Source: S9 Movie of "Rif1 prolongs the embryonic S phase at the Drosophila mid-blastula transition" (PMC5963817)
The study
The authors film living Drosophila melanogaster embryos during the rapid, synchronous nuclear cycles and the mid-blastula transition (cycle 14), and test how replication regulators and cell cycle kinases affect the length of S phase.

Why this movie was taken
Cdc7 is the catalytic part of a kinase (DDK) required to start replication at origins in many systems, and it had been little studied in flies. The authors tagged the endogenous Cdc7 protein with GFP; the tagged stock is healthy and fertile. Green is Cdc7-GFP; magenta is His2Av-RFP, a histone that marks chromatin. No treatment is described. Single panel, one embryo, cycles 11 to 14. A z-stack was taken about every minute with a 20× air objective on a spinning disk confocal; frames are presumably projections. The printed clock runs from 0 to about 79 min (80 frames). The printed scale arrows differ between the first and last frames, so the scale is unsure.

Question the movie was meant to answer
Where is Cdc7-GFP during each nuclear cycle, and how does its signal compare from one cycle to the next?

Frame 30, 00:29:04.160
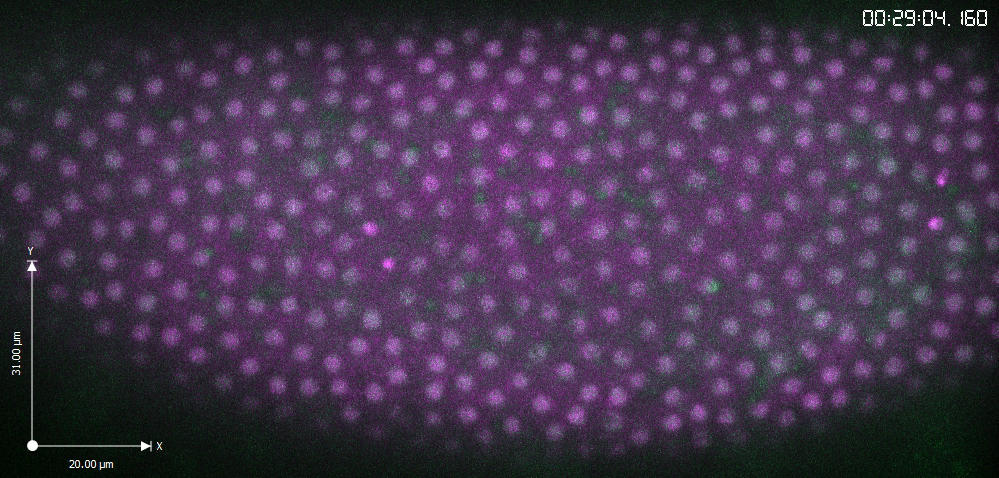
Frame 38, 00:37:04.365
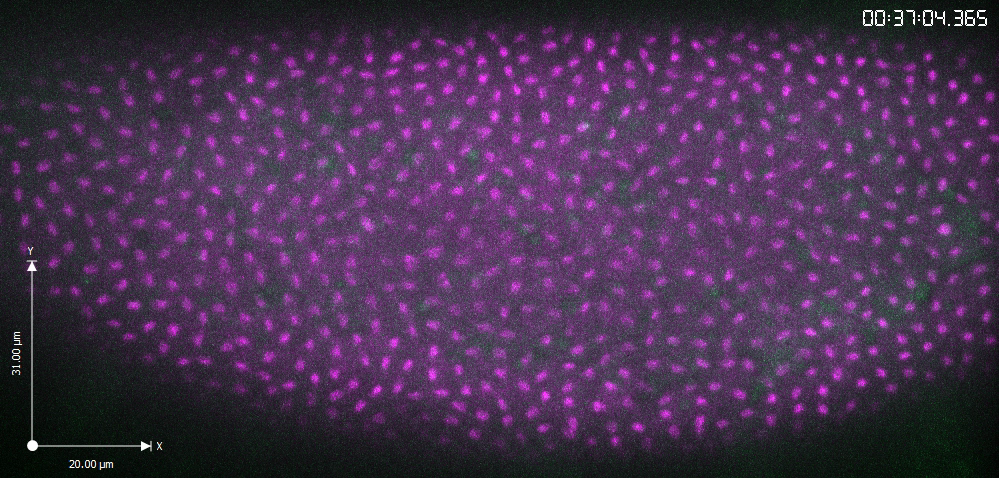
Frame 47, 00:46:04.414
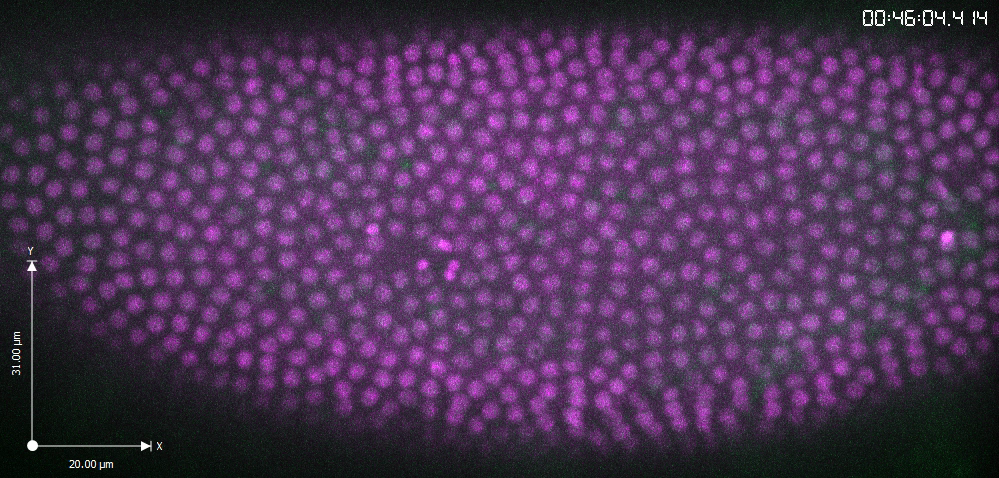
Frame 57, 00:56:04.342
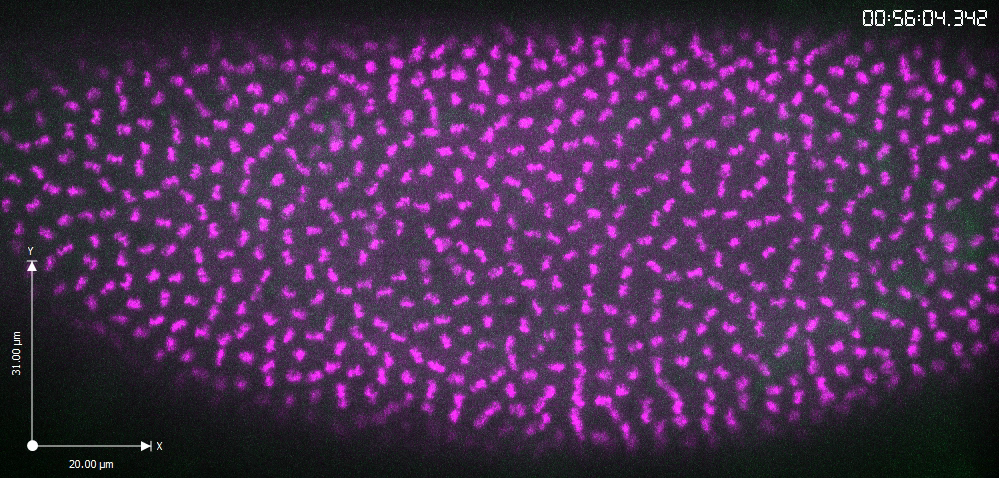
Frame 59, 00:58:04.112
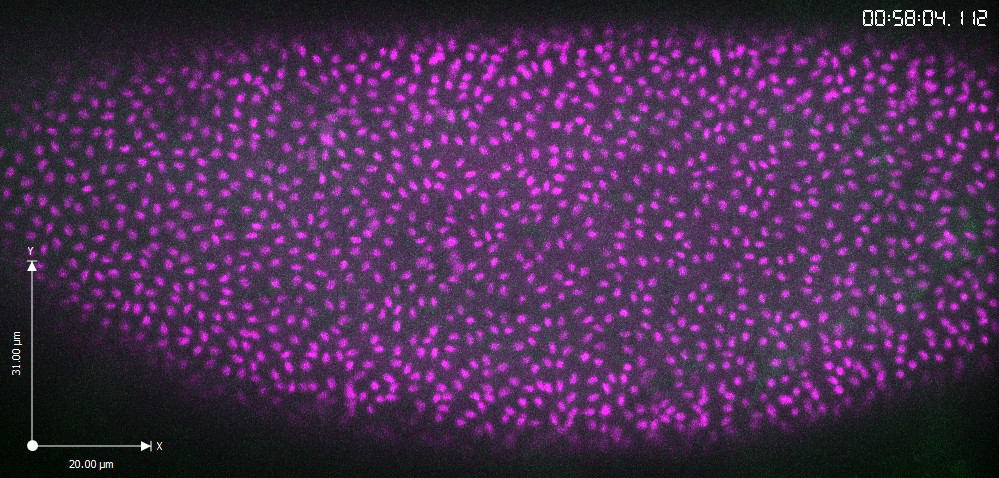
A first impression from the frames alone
Undivided nuclei hold Cdc7 while neighbours in the same cytoplasm have released it, and may skip a mitosis. Seen: at 33-34 min and again at 54-55 min, rounded survivors of the failed division stay round and Cdc7-positive while adjacent nuclei condense and lose Cdc7. Near the left survivor's position, a compact Cdc7-positive body is also present at 37-38 min (frames 38-39), when neighbours are segregating or only starting to regain Cdc7. It looks dim at 36 min, so continuous retention is not shown. Established: mitotic entry in this syncytium is nearly synchronous and envelope permeabilization normally follows Cdk1. Inference: a nucleus with unreplicated, damaged or doubled DNA may hold its envelope closed locally, for example through nuclear Chk1. It may even pass a whole mitosis without opening, so exit timing would be nucleus-autonomous. One survivor's roughly 1.7-fold Cdc7 concentration in interphase 13 could follow from never having fully returned its kinase to the shared pool. Yolk overlying a nucleus could mimic this in a projection.

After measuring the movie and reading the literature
Undivided fly nuclei release Cdc7 slightly late
In one living fly embryo, a nucleus that had failed to divide kept a replication kinase about one and a half to two and a half minutes after its neighbours had released it, in two mitoses running, and a second nucleus did so more weakly; neither was shown to skip a mitosis.

Two tests the claim needs cannot be run here: a second nuclear or envelope marker, and single z-planes. The cause is therefore open.

In the fly syncytium nuclei share one cytoplasm and enter mitosis nearly together. Cdc7-GFP fills interphase nuclei and disperses in mitosis (paper text). The first reader saw undivided nuclei keeping Cdc7 after neighbours had released it, and wondered whether they skip a mitosis.

The retention is there, most securely in one nucleus. The left survivor fails mitosis 11 and carries about twice its neighbours' histone signal in interphase 12. At frame 36 its neighbours are metaphase plates with green contrast 5; it is round with 21. In mitosis 13 it holds 28 against 8, then 18 against 7. A strict two-frame test finds 2 of 259 nuclei at frames 35-36, the left survivor and a probable granule site, and 1 of 506 at frames 55-56, the left survivor. The right survivor is also late in mitosis 12, 35 against 15 and then 24 against 5, but more weakly in mitosis 13 and it fails the strict test. Lags are about 1 to 2.5 minutes with one-minute sampling.

Bleed from red is two to three per cent and cannot explain this. Granules are the serious artefact: random nearby sites are as green in 14 of 3000 cases at frame 36 and 10 at frame 38, though in none at frames 55 and 56. One coincidence is conceivable; recurrence on the same nucleus at each mitosis is much less so.

The larger interpretation is only partly supported. Release time differs between a nucleus and others close by, so something local acts (inference). A skipped mitosis is not shown: the left nucleus reaches neighbour level at frame 37 and by frame 58. It refills at frame 38, a minute early, so its opening may have been brief or incomplete, but granules may add to that value. Four other bright compact nuclei show at most slight retention in mitosis 13, so failed division alone is not enough. Late envelope opening, chromatin-bound Cdc7 and Chk1 action cannot be separated.

S1, S2 and S8 gave no usable survivor. The paper's passages and Fig 7 do not report the event. The nearest paper opened describes asynchronous nuclei in fixed mof mutants; fused nuclei in maternal-haploid embryos are described as synchronized. What is left as new is the live timing of Cdc7 release in an undivided nucleus. I rate it a new case of a known kind, from one embryo.

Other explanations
1) Cdc7 held on chromatin in an opened nucleus: about 0.2. For: green overlies chromatin (offset 0.3-0.5 px). Against: chromatin shape is late too. Not separable here.
2) Overlying or adjacent granules: about 0.12 as main cause. For: a green granule lies beside the left nucleus at about frames 26-28 and a pale streak extends from it at 36-38; random nearby sites match it in 14 of 3000 at frame 36 and 10 of 3000 at 38, and match the right nucleus in 18 and 43 of 3000 at frames 36-37. Against: 0 of 3000 at frames 55 and 56 (left) and 34 and 35 (right); the left nucleus is dimmer than neighbours at 32-33; the excess comes and goes with mitosis and recurs. The frame 36 and 38 values and the right nucleus at 36-37 are therefore the less secure ones.
3) Red bleed or display scaling: about 0.02. Slope 0.02-0.03; neighbours with equal or more red have G near 4-5.
4) Mitotic wave or regional lag: about 0.06. Neighbours all round are in metaphase, but nuclei near (415,258) and (440,245) also lag at frame 35, so local lag is not unique to survivors.
5) High Cdc7 in interphase 13 as carry-over: weak. The right nucleus was already about 1.5-fold its neighbours at frame 32 (46 vs 30), and survivors overlap neighbours in projection at about frames 43-53.

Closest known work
Nearest opened: PMC3566930 (passages), mof mutant fly embryos with mitotic asynchrony, bridges and fallout. Same: nuclei out of step in a shared cytoplasm. Different: fixed and mutant, no timing of protein release, no nucleus followed.
PMC5374399 (passages): fused higher-ploidy nuclei tracked live and described as synchronized in the syncytium; no delay reported there, which counts against extra DNA alone as cause.
PMC13197460 (passages): live mitotic failures, delayed telophase, regional asynchrony; no nuclear protein followed into the next mitosis.
PMC12754778 (passages): Cdc7 foci at anaphase and early S phase in normal nuclei.
PMC11379398 (passages): reassembly defects, nothing on late release in those passages.
Sullivan et al. 1993 (PMC275719), "Delays in anaphase initiation occur in individual nuclei of the syncytial Drosophila embryo": not open, title only, so a lead.
Left as new: late release of a replication kinase at mitotic entry, timed live in an undivided nucleus over two mitoses.

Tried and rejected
Red bleed (too small); repeated frames (none in frame differences); skipped mitosis (unsupported); carry-over of Cdc7 into interphase 13 (not needed). The census in a check counted scale arrows and was redone with masks. Tracks swapped or lost objects (left 26-28 and 41-45, right 55 and 57, R2 several) and those values were not used. Generalising to nuclei C-F failed. Right survivor failed the strict two-frame test. Fate of the left survivor after mitosis 13 was viewed: a large compact body sits nearby at frames 60-62, but identity is uncertain because neighbours overlap.

